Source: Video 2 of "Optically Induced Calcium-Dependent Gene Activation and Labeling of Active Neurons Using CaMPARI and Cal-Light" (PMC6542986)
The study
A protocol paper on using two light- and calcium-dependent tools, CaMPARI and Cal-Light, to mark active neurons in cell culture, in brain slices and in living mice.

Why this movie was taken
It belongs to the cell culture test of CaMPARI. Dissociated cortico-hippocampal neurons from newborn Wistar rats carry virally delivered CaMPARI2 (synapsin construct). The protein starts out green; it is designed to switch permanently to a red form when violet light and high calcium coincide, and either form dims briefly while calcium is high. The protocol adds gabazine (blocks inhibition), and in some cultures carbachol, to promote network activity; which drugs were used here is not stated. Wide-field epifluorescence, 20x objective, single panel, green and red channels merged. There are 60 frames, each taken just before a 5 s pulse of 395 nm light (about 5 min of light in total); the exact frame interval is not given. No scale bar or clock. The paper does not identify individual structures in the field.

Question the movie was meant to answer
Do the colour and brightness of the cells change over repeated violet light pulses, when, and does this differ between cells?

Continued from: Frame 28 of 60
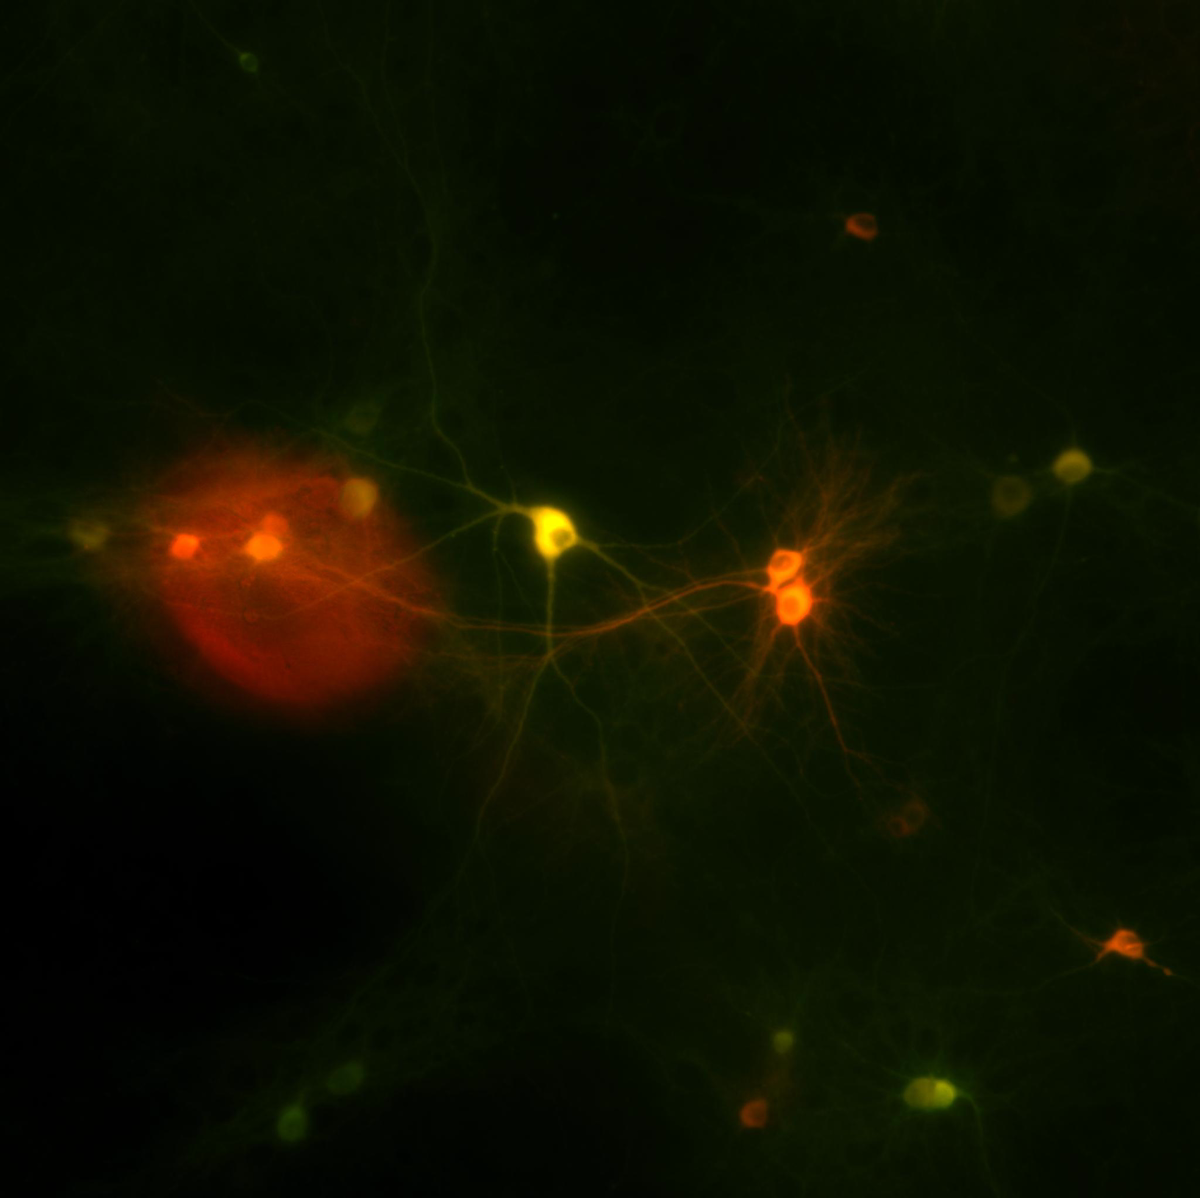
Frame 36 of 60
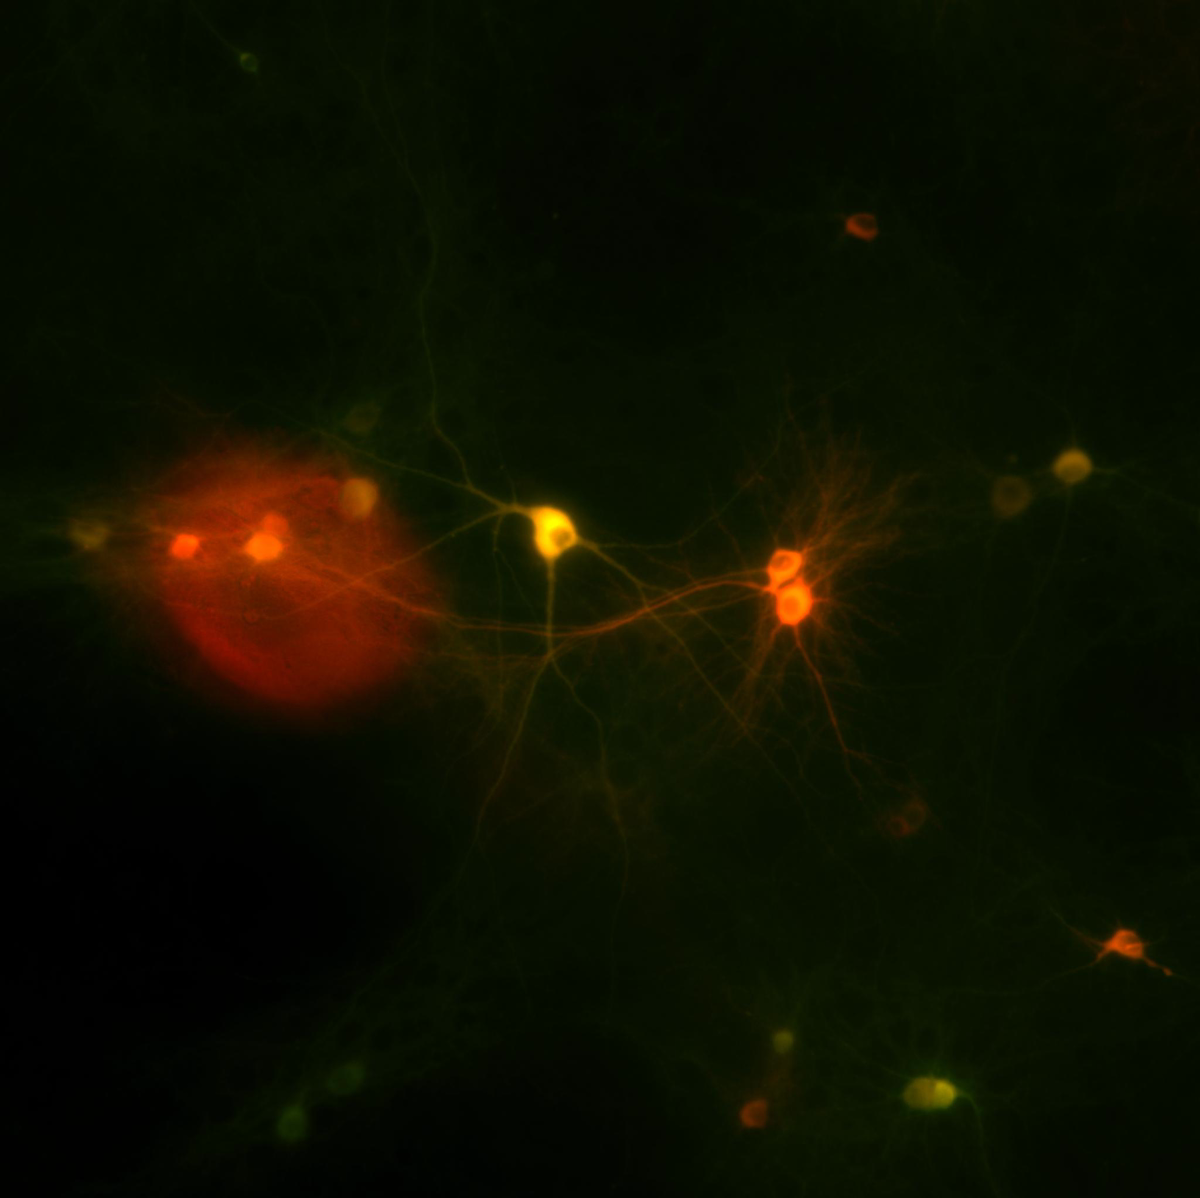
The early converters pass through a quiet stretch: frames 29–36 show no shared dimming, and their conversion almost stops. Their unconverted sensor now falls by only about 1% per pulse and converted signal holds nearly steady in the touching pair, bundle and small distant neurons, although a sizeable unconverted pool remains. In earlier bursts single events removed several times that much. Their plateau therefore probably reflects missing calcium at the moment of the light more than a lack of sensor. This does not show that firing stopped, since one image before each pulse can miss brief transients, but no sudden loss of unconverted signal betrays a hidden burst either.

The slower neurons meanwhile carry on as before. The multipolar neuron keeps shifting toward converted signal in its soma and processes, losing unconverted sensor at least as fast as the early converters now do; the neuron beyond the pair and the touching bodies near the lower edge follow. The shift has no obvious step, which fits slow conversion at low calcium or from weak activity, with some bleaching of the unconverted form probably adding to it.

The two somata below the disc keep fading without visible conversion, again favouring bleaching.

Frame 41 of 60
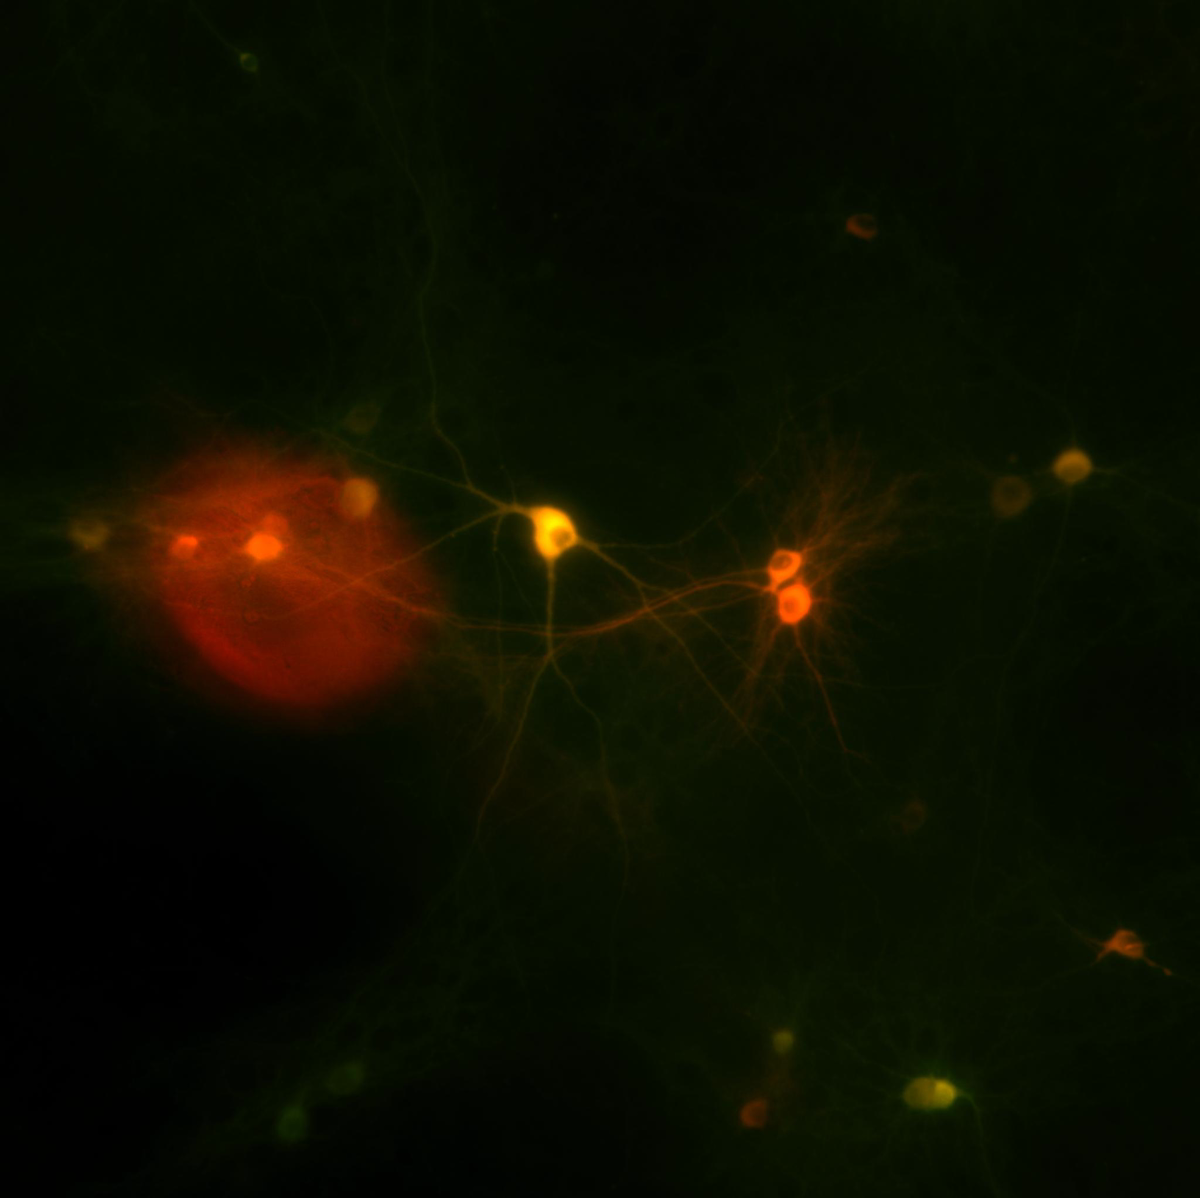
The early-converting neurons are bursting together again after the quiet stretch: they dim in step at frame 38, recover fully by frames 39 and 40, and dim again, more strongly, at frame 41. The touching pair, their fine processes and bundle, the faint cell below them and the separated small neurons all take part. So does the small soma farthest out on the disc, which supports its being an active neuron. With the disc and multipolar neuron steady, the most likely cause is a shared calcium rise dimming converted CaMPARI2. The recovery after frame 38 excludes bleaching for that dip; for frame 41 it is not yet seen.

The faint cell and small neurons lose proportionally more than the pair's somata, about 35–45% against under 20% at frame 41, at least partly because the pair is close to saturation.

Conversion resumes with the burst. Unconverted signal drops by several percent across frame 38 and does not return, and converted signal recovers to slightly above its previous level. The gain is small, so bleaching of the converted form may offset part of it. The multipolar neuron and the neuron beyond the pair show no clear dip, while the touching bodies near the lower edge dip only by about 5%.

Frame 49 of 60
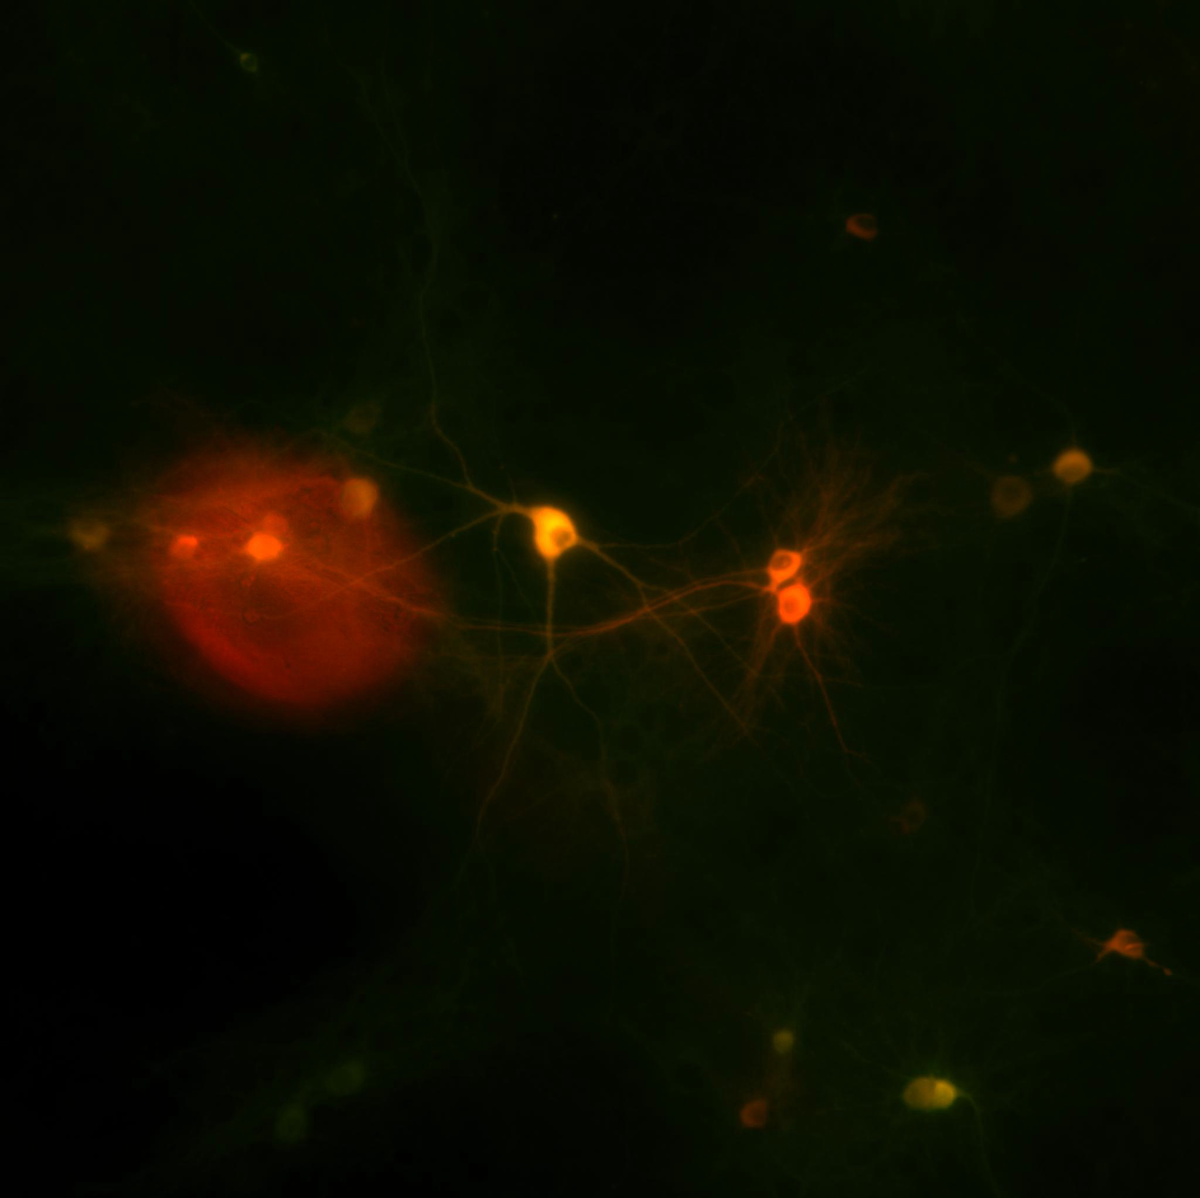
The early-converting neurons have come through one shared calcium rise and seem to be in another. The touching pair, their bundle and fine processes, the faint cell below them and the separated small neurons regain most of their converted signal by frame 42 and nearly all by frame 43, so the frame 41 dip was reversible dimming rather than bleaching. They stay near that level through frame 48, then dim together at frame 49 while the disc and the neuron beyond the pair hold steady; the touching bodies near the lower edge dip only slightly. A recurring network burst remains the best reading, though recovery from this latest dip is not yet seen. The uneven gaps between dips cannot give a burst rate, because each image samples only one moment between pulses.

Between dips the converted signal does not climb and unconverted sensor falls by only about 1% per pulse, as in the earlier quiet stretch. The multipolar neuron still shifts slowly toward converted signal in its soma and processes, without a clear dip; falling unconverted signal contributes, so bleaching may help. The two somata below the disc keep fading without visible conversion.

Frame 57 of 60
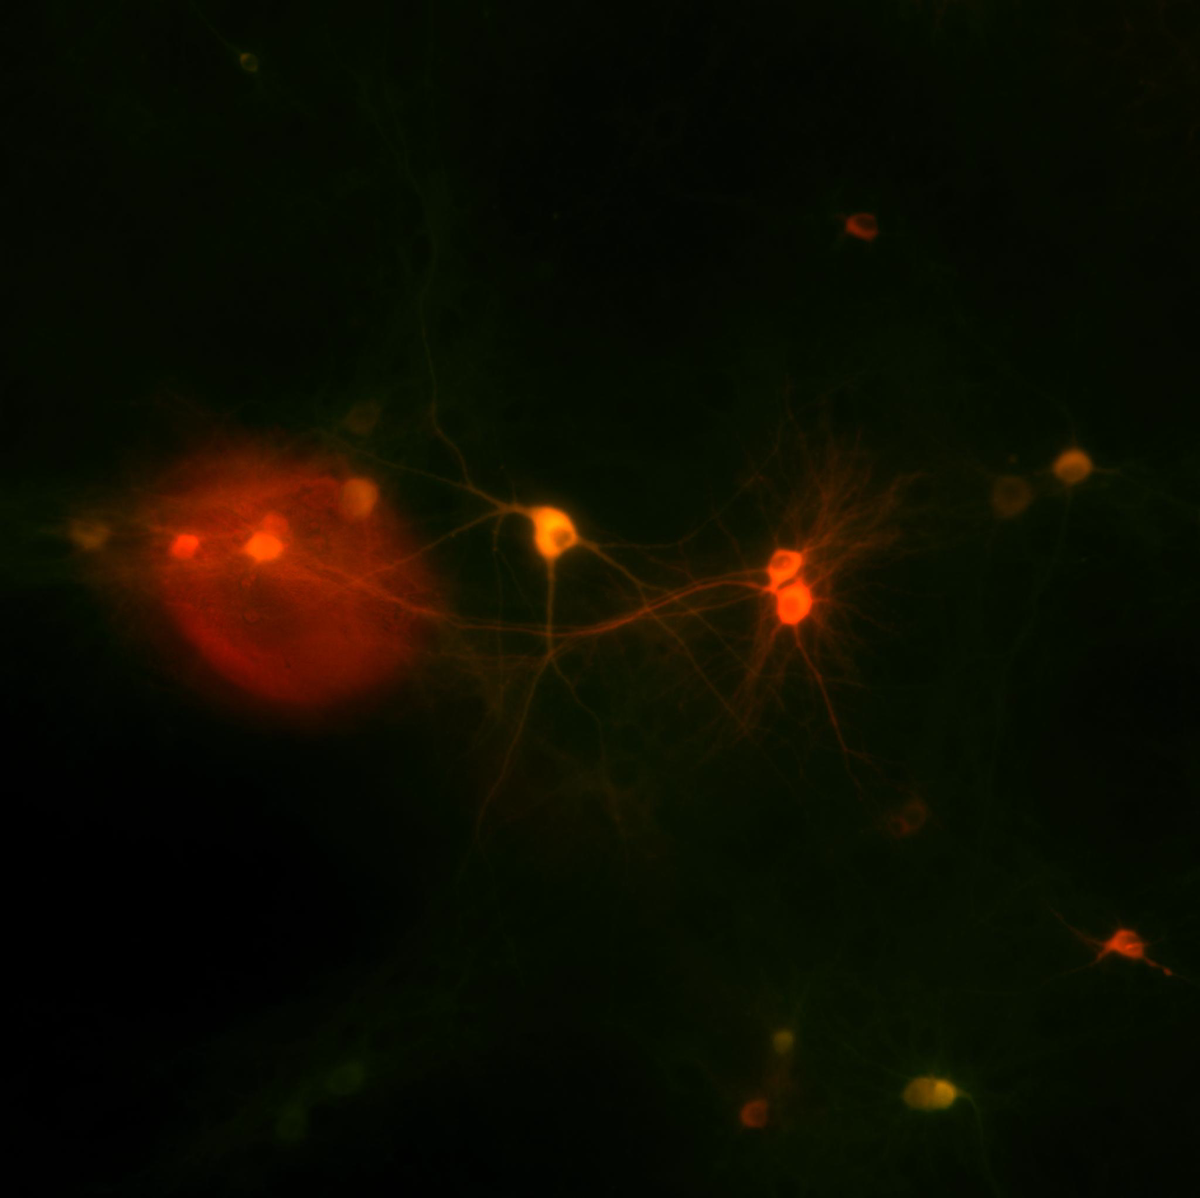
The early-converting neurons come out of the frame 49 calcium rise and then burst once more. By frames 50–51 the touching pair, their bundle and fine processes, the faint cell below them, the separated small neurons and the outermost small soma on the disc have regained converted signal, which confirms reversible dimming. They hold nearly steady through frame 54, then dim together at frame 55, some small neurons by 30–40%. They are partly back at frame 56 and mostly back at frame 57, so this event either outlasted one image or was followed by a weaker second rise. The unconverted signal barely dips at frame 55 but is several percent lower by frame 57, as expected if the burst overlapped a violet pulse and drove further conversion.

Converted signal returns to about its earlier level without a lasting rise. Some unconverted sensor is still being lost, so fresh conversion and bleaching of the converted form may roughly balance.

A small neuron far above the disc, slow until now, has gained converted signal and dips in the same image, so it seems to have joined late. The multipolar neuron does not dip and continues its gradual shift; the touching bodies near the lower edge dip about 5%. The two somata below the disc stay faint and visibly unconverted.

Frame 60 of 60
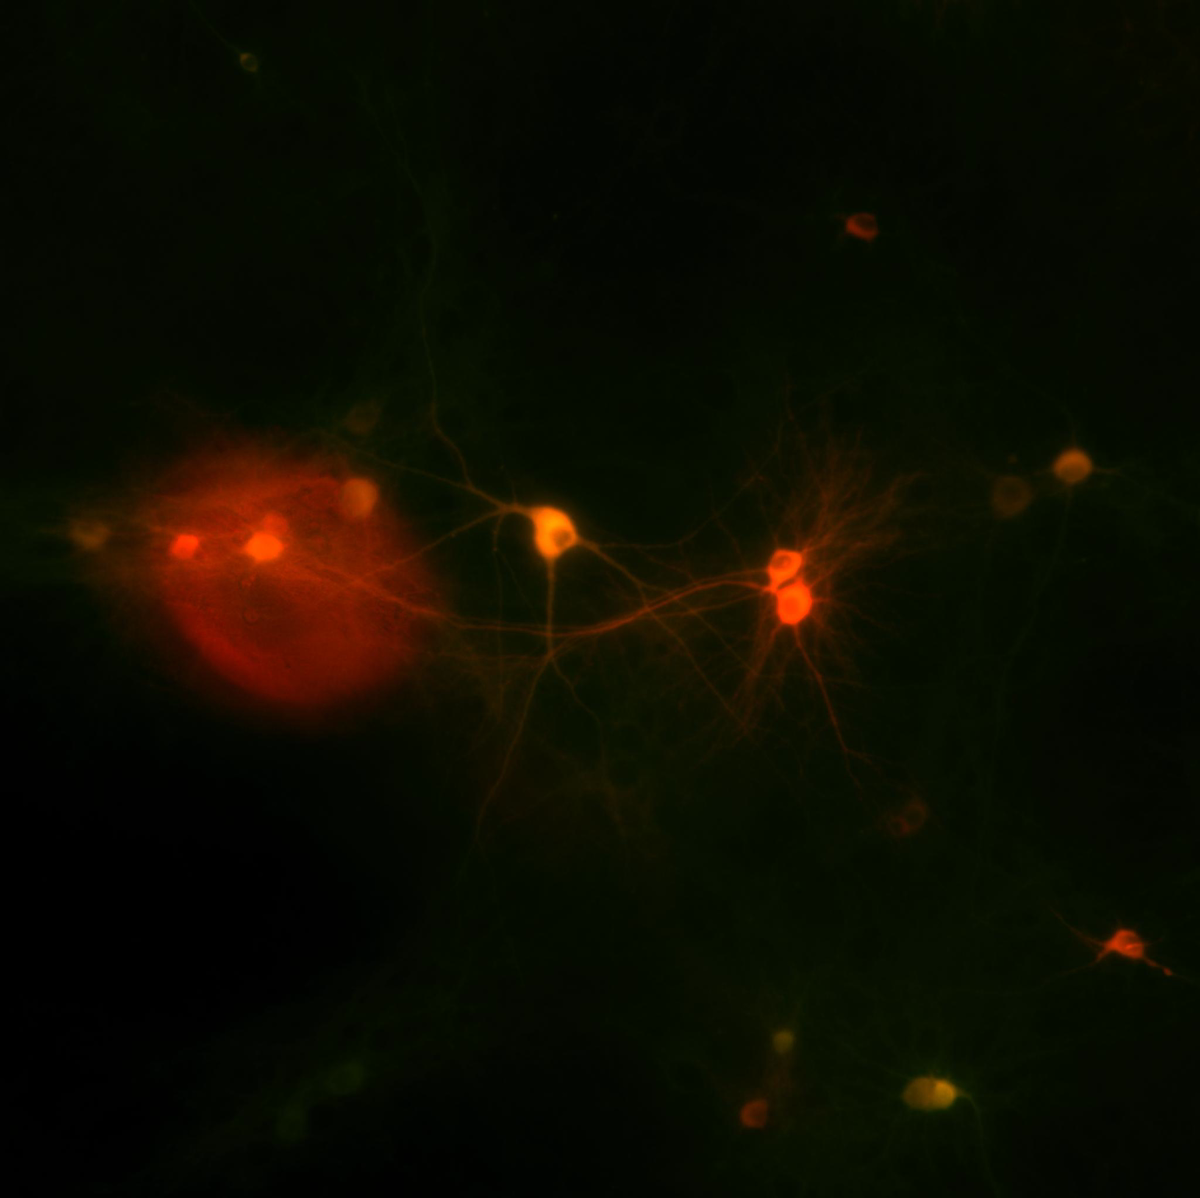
The early-converting neurons pass through one more brief, shared calcium rise. At frame 58 the touching pair's fine processes, their bundle, the faint cell below them and the separated small neurons lose converted signal, the small neurons and faint cell by roughly 10–30%, then regain most of it by frame 59 and a little more by frame 60. The disc, the multipolar neuron and the neuron beyond the pair do not dip, and the touching bodies near the lower edge dip only slightly, so this is probably another network burst. The early converters evidently remain responsive late in the light series. Their converted signal ends slightly below its level before the last two bursts, which suggests some bleaching, or calcium not yet back at rest.

The multipolar neuron becomes only marginally more converted, while the touching bodies near the lower edge still hold much unconverted sensor. Similar light has thus left cells at very different end points: about 30% of the unconverted signal of frame 2 remains in the early converters, about 40% in the multipolar soma and about half in the touching bodies and the neuron beyond the pair. Cells with strong shared dips converted early and most fully, which links conversion to activity, though expression, calcium handling, slow low-calcium conversion and bleaching prevent reading the final colour as a spike count.

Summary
Cultured neurons express CaMPARI2, which converts permanently when violet light arrives while calcium is bound and dims reversibly while calcium is high. At frame 1 they hold essentially unconverted sensor. At frame 5 the touching pair, their processes and scattered small neurons dim together, and at frame 6 they return with clear converted signal. A second shared dip at frame 9 is followed by another jump at frame 10. By frame 20 converted sensor dominates these early converters, and from about frame 28 their converted signal is nearly flat although roughly half of their unconverted signal remains.

The early converters dim together at frames 5, 9, 14, 19 (weakly), 23, 25, 38, 41, 49, 55 and 58, then recover. Shared calcium rises, probably network bursts, best explain this. Most of these events leave several percent less unconverted sensor, against about 1% for a quiet pulse; a similar loss between frames 16 and 17 suggests a burst missed by the images. During frames 29–36 no dips appear and conversion nearly stops.

The multipolar neuron shifts smoothly from about frame 6, without dips. The neuron beyond the pair does so more slowly, and the touching bodies near the lower edge shift only after about frame 14, with very weak dips. A small neuron far above the disc joins the dips late. Two somata below the disc fade without visible conversion. The disc, converted-like from the start, is not evidence of activity.

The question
Yes, colour and brightness change, and the cells differ clearly. Comparing frames 1, 13 and 28 shows early converters moving from mainly unconverted to mainly converted sensor, while the multipolar neuron and the touching bodies lag; frame 60 shows their different end points. Frame 55, against frames 54 and 57, shows reversible dimming concentrated in the early converters.

The movie answers when only partly: pulse order is known, but there is no clock, brief calcium rises between images are missed, and overlap between the displayed channels probably hides the first converted protein. It does not establish why cells differ. Stepwise conversion tied to shared dips supports activity, but there is no independent activity recording, no-light control or activity-blocked control.

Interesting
1. Separated neurons dim together while the multipolar neuron, whose processes cross the bundle, does not. In cortical cultures with inhibition blocked, synchronous events tend to involve almost every cell [PMC3795681], so its absence is notable. The dimming cells may share a synaptically driven subnetwork. I am confident of the shared dips, moderately of bursts, and unsure of the wiring. Fast calcium imaging with paired recordings, then glutamate receptor blockers, would test this.

2. The multipolar neuron converts smoothly, without dips, and in the quiet stretch loses unconverted sensor at least as fast as the early converters. It could have weak steady activity, raised resting calcium, or strong calcium buffering that flattens transients. The gradual shift is clear, though bleaching contributes uncertainty; the cause is a guess. Tetrodotoxin with the same light, patch recording and calcium chelation would separate these.

3. Two somata below the disc nearly vanish without visible conversion, although the multipolar neuron keeps its signal. Their signal may include easily bleached autofluorescence, or unhealthy cells may lose sensor. The fading is certain, bleaching probable, and the cell state unknown. Sensor-free cultures, viability dye and imaging after a dark recovery period would help.

